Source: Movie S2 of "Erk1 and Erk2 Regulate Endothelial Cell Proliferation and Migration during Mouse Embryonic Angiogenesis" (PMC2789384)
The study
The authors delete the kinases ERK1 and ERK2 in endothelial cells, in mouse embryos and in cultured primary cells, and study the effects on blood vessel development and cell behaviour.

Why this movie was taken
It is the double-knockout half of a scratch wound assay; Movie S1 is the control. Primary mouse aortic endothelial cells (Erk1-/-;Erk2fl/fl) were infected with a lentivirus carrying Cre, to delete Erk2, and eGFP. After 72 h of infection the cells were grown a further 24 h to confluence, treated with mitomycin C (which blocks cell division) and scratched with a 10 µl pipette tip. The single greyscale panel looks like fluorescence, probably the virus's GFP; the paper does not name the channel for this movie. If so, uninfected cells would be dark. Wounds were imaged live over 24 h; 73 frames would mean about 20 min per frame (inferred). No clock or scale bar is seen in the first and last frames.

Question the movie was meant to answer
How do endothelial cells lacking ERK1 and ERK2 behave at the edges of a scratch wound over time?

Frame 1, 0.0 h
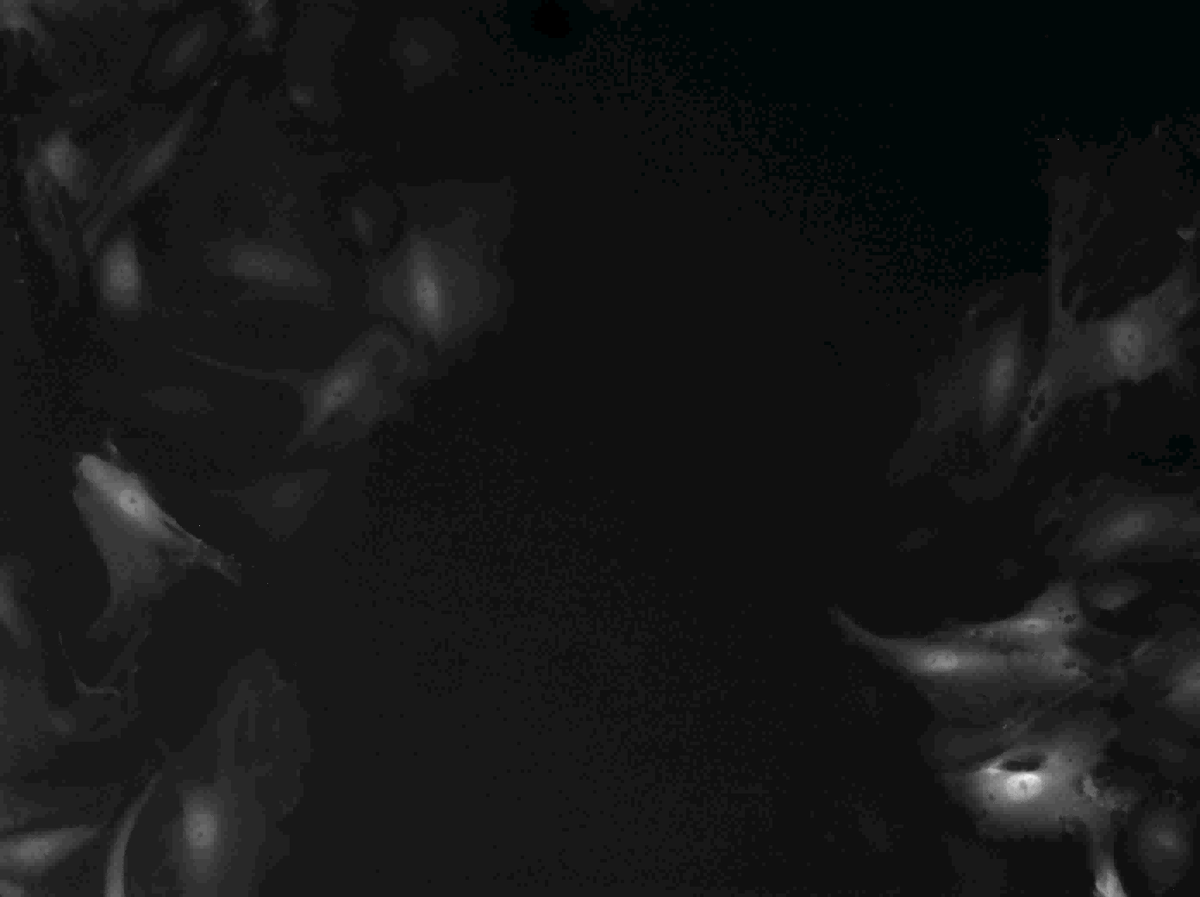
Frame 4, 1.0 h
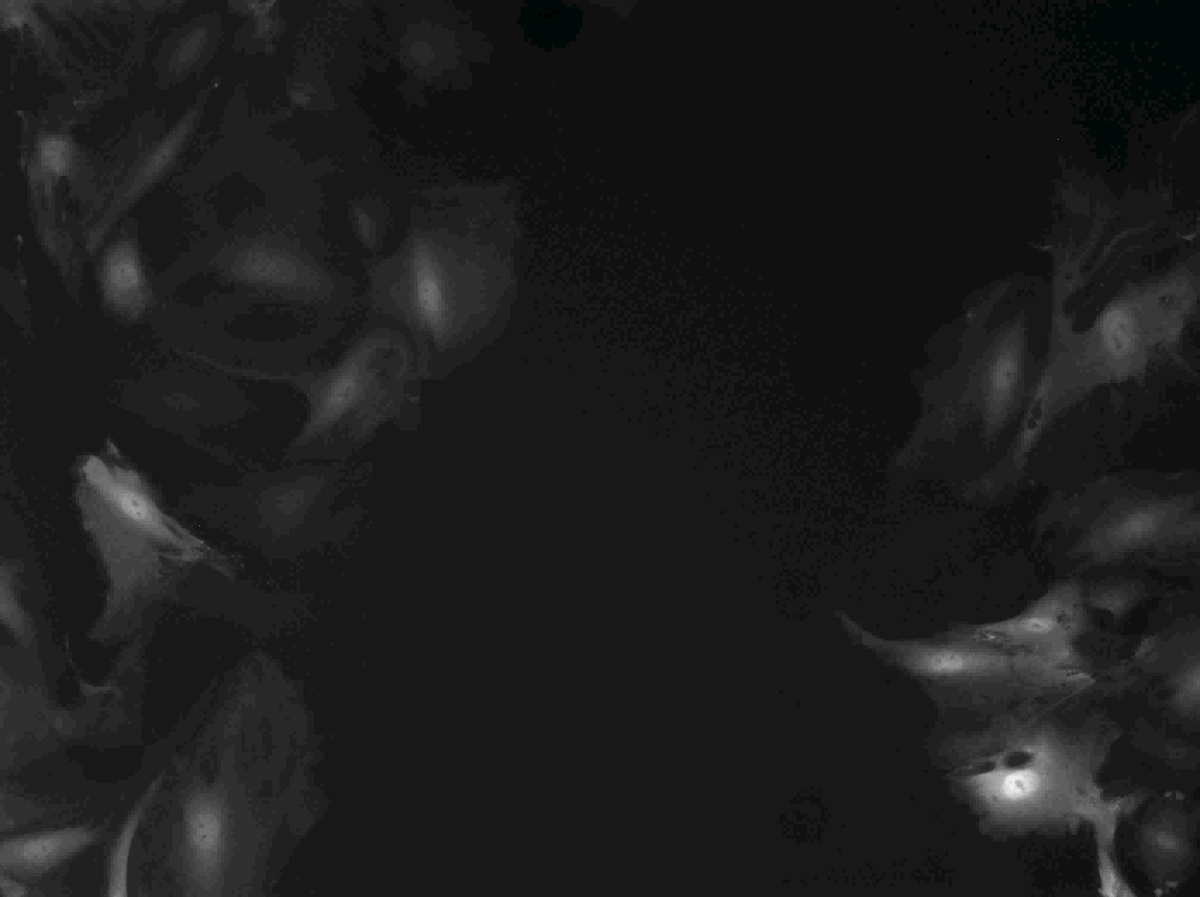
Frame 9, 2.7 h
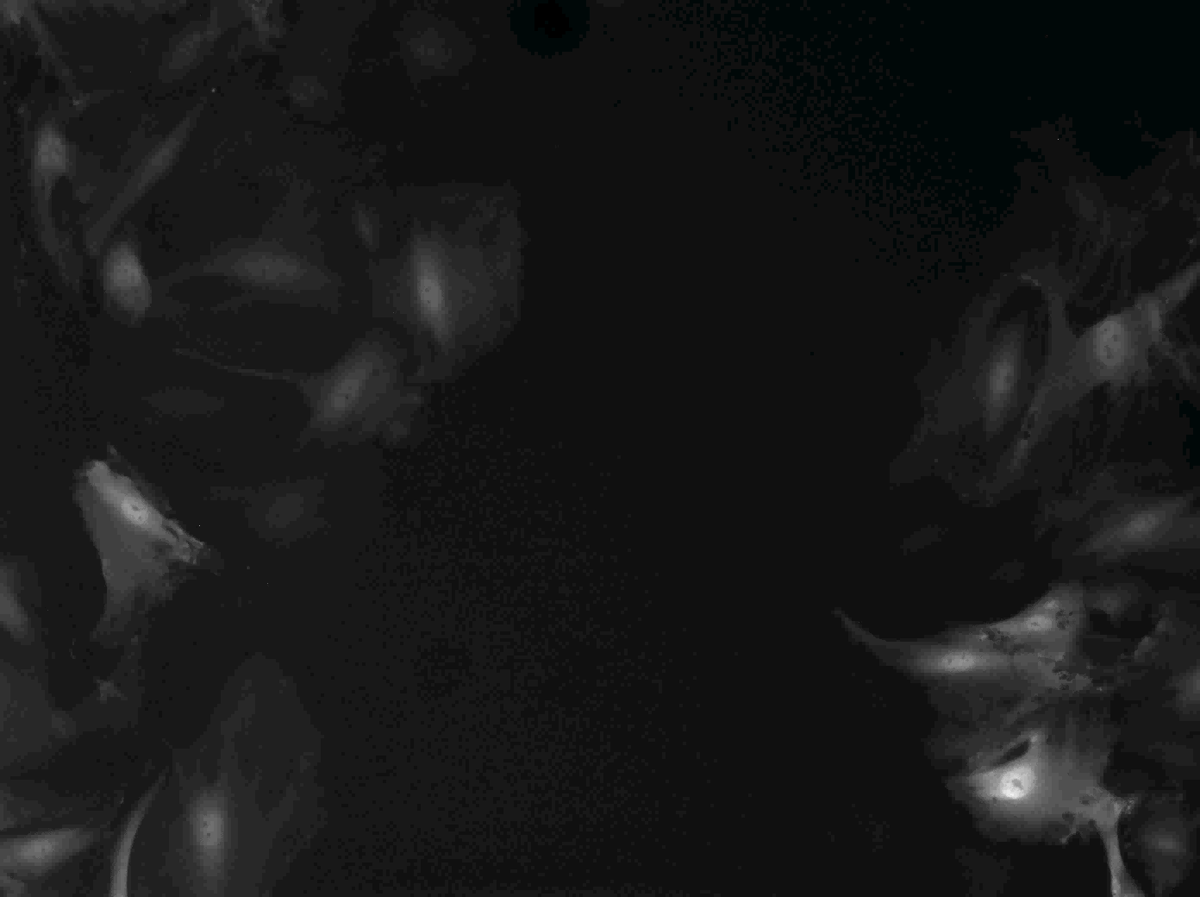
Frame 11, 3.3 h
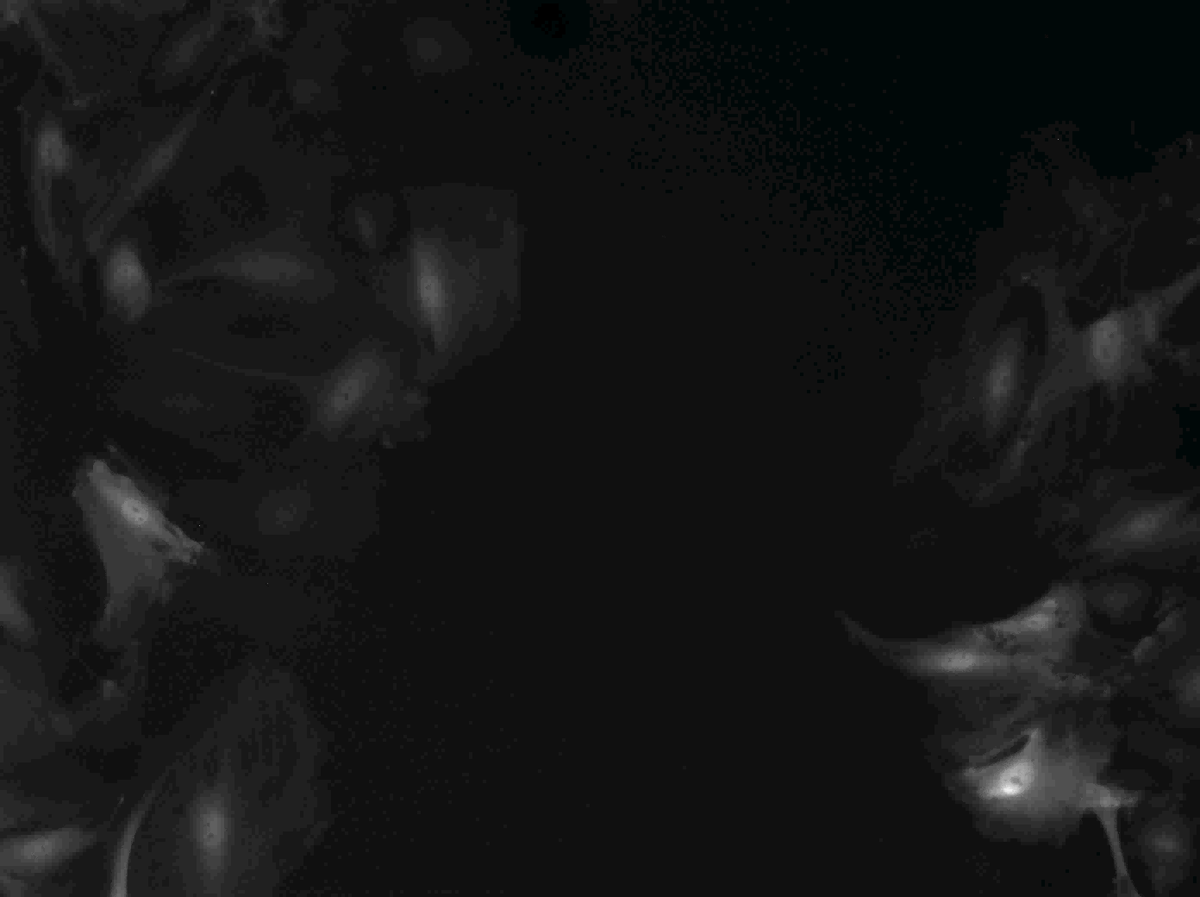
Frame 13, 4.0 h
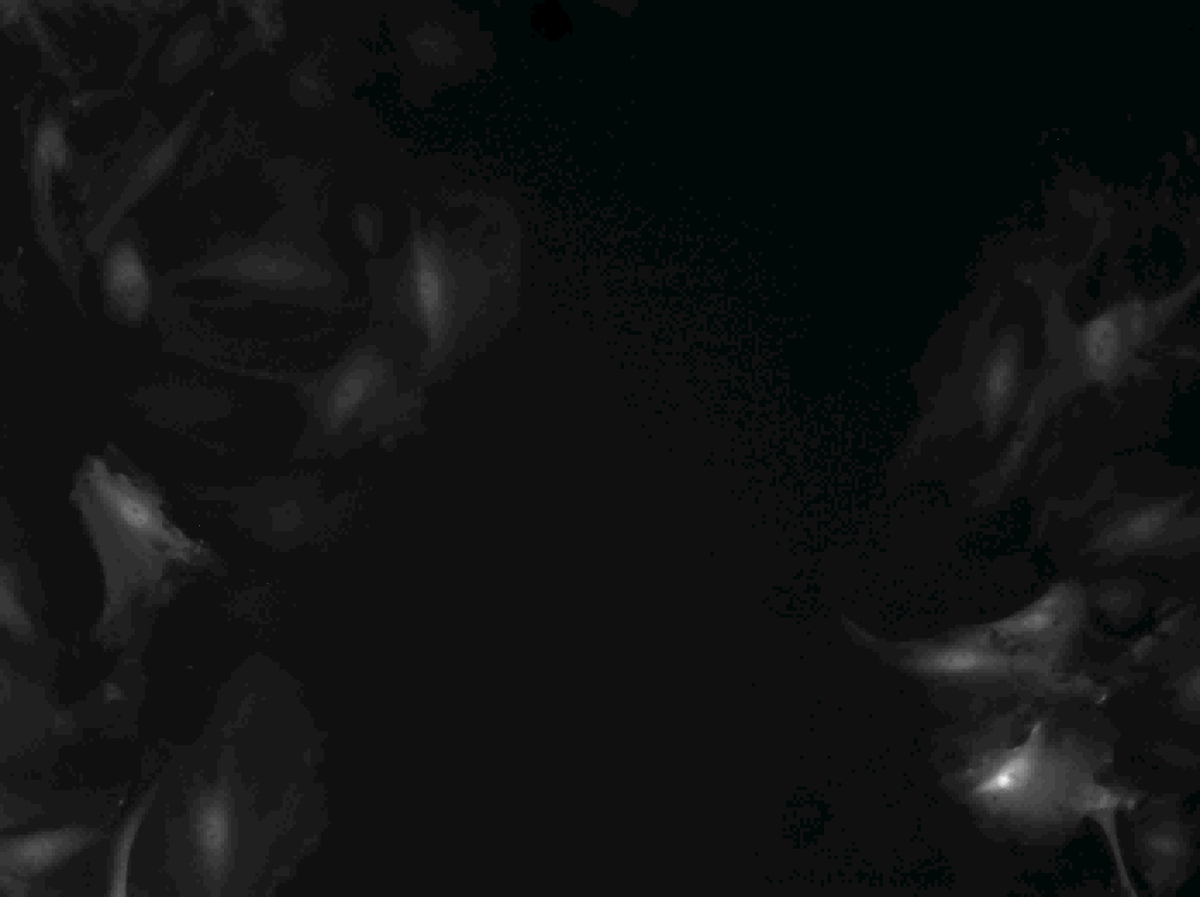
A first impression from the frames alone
The nucleus makes a slow round trip: toward the wound, then back to about its starting distance. Seen: by eye, the nucleus shifts toward the gap by roughly half to two thirds of its own width over the first 4-5 h, stays there until about 10-11 h, then drifts back. By 15-16 h it is about as far from the wound as at 0 h, and it stays there to 24 h. The notes treated the pieces separately ('barely moves', 'drifts back'), but together they form one excursion of about 15 h with almost no net gain. The neighbouring process tip stays fixed, so stage drift is unlikely. Inference: the cell does move, but something like an elastic tether to its neighbours or to old adhesions pulls it back. Alternatively, it lacks a stable direction. Tail detachment at 4.3-4.7 h falls near the end of the forward leg, so releasing the rear did not secure the gain.

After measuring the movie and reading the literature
A nucleus moves out and back within one cell
In one ERK1/2-deleted endothelial cell at a scratch edge, the nucleus moved about half its own width toward the wound as the cell edge crept forward a little, then slid all the way back over the next hours without the cell body moving back with it.

What could not be tested comes first. The cause is unknown: there is no actin, adhesion or microtubule label. The control movie shows much smaller, fast-moving cells, with no nucleolus visible in the cell examined, so nothing here can be credited to ERK loss. The claim below rests on one cell.

The round trip is real. The nucleolus gives a sharp landmark; it moves 22 px toward the gap, about 0.6 of a nuclear width, by 7-8 h, then 28 px back by 16 h, and stays. A speck in the same cell holds to about half a pixel SD, so drift and tracking error are excluded. Of 11 tracked labelled cells, this is the only full return; three others go back by 55-65% of smaller moves and seven by 0-25%.

Two details of the first account change. The tail lets go between frames 13 and 15, at the start of the larger forward step and not near its end. The slow return has begun by 9-10 h.

The two legs differ. Going forward, the cell edge creeps with the nucleus (r = 0.96-0.98), but moves 5-7 px in the larger step while the nucleus moves 13 px. So 'the cell does move' is right in part, and my first reading of a fixed edge was too strong. Going back, the nucleus moves 26 px while the lower cell body shifts 2-5 px the other way at all three thresholds tried. The left-edge position in this leg depends on threshold and does not decide. The return is therefore best read as nuclear movement inside the cell, and a recoil of the whole cell is unlikely. A tether acting only on the nucleus is not excluded.

Nuclear position follows the tilt of the bright perinuclear axis in this cell (r = -0.94; detrended r = -0.91, p < 0.001). The same test passes in 2 of 10 other cells, one weakly, and fails in 8. Axis change is thus a companion here and a possible driver, not a rule.

The paper reports that double-knockout cells fail to enter the wound and lose inner stress fibres, paxillin and FAK. The text and figures I read, with S3 and S5, do not describe nuclear position or time-resolved motion.

Nuclei that reverse inside stationary cells are known in patterned glioma cells (PMC3972233), and wound-edge fibroblasts move nuclei rearward (PMC9120458). This is a modest new case of a known kind. A useful test is to film nuclei, actin and adhesions at one magnification in control and knockout cells.

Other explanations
1. Whole-cell advance then tethered recoil of the cell (first reader). For: edge and body do creep forward with the nucleus (r = 0.96-0.98) and the tail lets go as the larger step starts. Against: on the return the lower body centroid does not go back at any threshold; the return is slow, about 26-28 px over 8 h, and overshoots. 0.15. A tether acting on the nucleus alone is not excluded.
2. Motor-driven nuclear oscillation (dynein, microtubules; as in patterned glioma cells, PMC3972233). For: nucleus slides against a body that does not return. Against: one cycle only, tied to visible shape change; no label. 0.2, may coexist.
3. Rearward actin-flow nuclear positioning (PMC9120458) for the return. For: direction. Against: begins some 9 h after the movie starts. 0.1.
4. Stage drift or focus. Against: speck SD about 0.5 px; tip cell's nucleus goes the opposite way. Under 0.02.
5. Ordinary slow wandering of the nucleus. For: 3 of 10 other cells partly go back and most axis tests fail. Against: smooth one-signed legs well above tracking error. 0.2, overlapping with 2.
6. Specific effect of ERK loss: cannot be tested here.

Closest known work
Nearest, PMC3972233 (opened, targeted passages): glioma cells on fibronectin stripes. C6 nuclei oscillate uncoupled from the cell centroid; U87 nuclei under myosin II inhibition oscillate slowly 'but the cell edges remain stationary'. Same: nucleus reverses inside a cell that does not. Differs: patterned bipolar glioma cells, repeated cycles. It cites 'auto-reverse nuclear migration' (Szabo et al.; not found in a check, not opened).
PMC9120458 (opened, targeted passages): wound-edge fibroblasts move the nucleus rearward with dorsal actin cables; ventral stress fibres can oppose this. Same: rearward nuclear motion at a wound. Differs: one-way, LPA-triggered, imaged over about two hours.
PMC7295813 (abstract only): actomyosin tug-of-war positioning in droplets; same in principle only.
Left as new: a single out-and-back trip in an unpatterned ERK1/2-deleted endothelial cell, with the forward step at tail release and the return alongside axis straightening, n = 1.
From memory, not tested: forward nuclear movement after tail detachment in fibroblasts; not returned by checks.

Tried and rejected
- Withdrawn: 'the nucleus moves in a cell whose edge is unrelated to it'. The whole-movie correlation (r = -0.07) hid a forward leg with r = 0.96-0.98. The outline centroid also ranges 17 px over f9-71.
- Axis-nucleus coupling as a general rule: fails in 8 of 10 other cells.
- A shared excursion of all nuclei on this margin: rejected. The tip cell's nucleus moves up to about 33 px away from the gap; the two upper cells move 31-48 px toward it and return 0-4%.
- Blob tracker on the focal cell jumped between nucleus and a bright patch; replaced by the nucleolus. Other cells still use the blob tracker, so their return fractions are coarser.
- Patch matching on the top dark spot was unreliable; deforming-cell patches unusable for drift. First drift script crashed.
- Outline before about f9 and along the top leaks into the overlapping neighbour; a check uses only the lower, freer half.
- Axis-versus-nucleus lag not resolved.
- A fairly stationary bright control cell has no visible nucleolus.

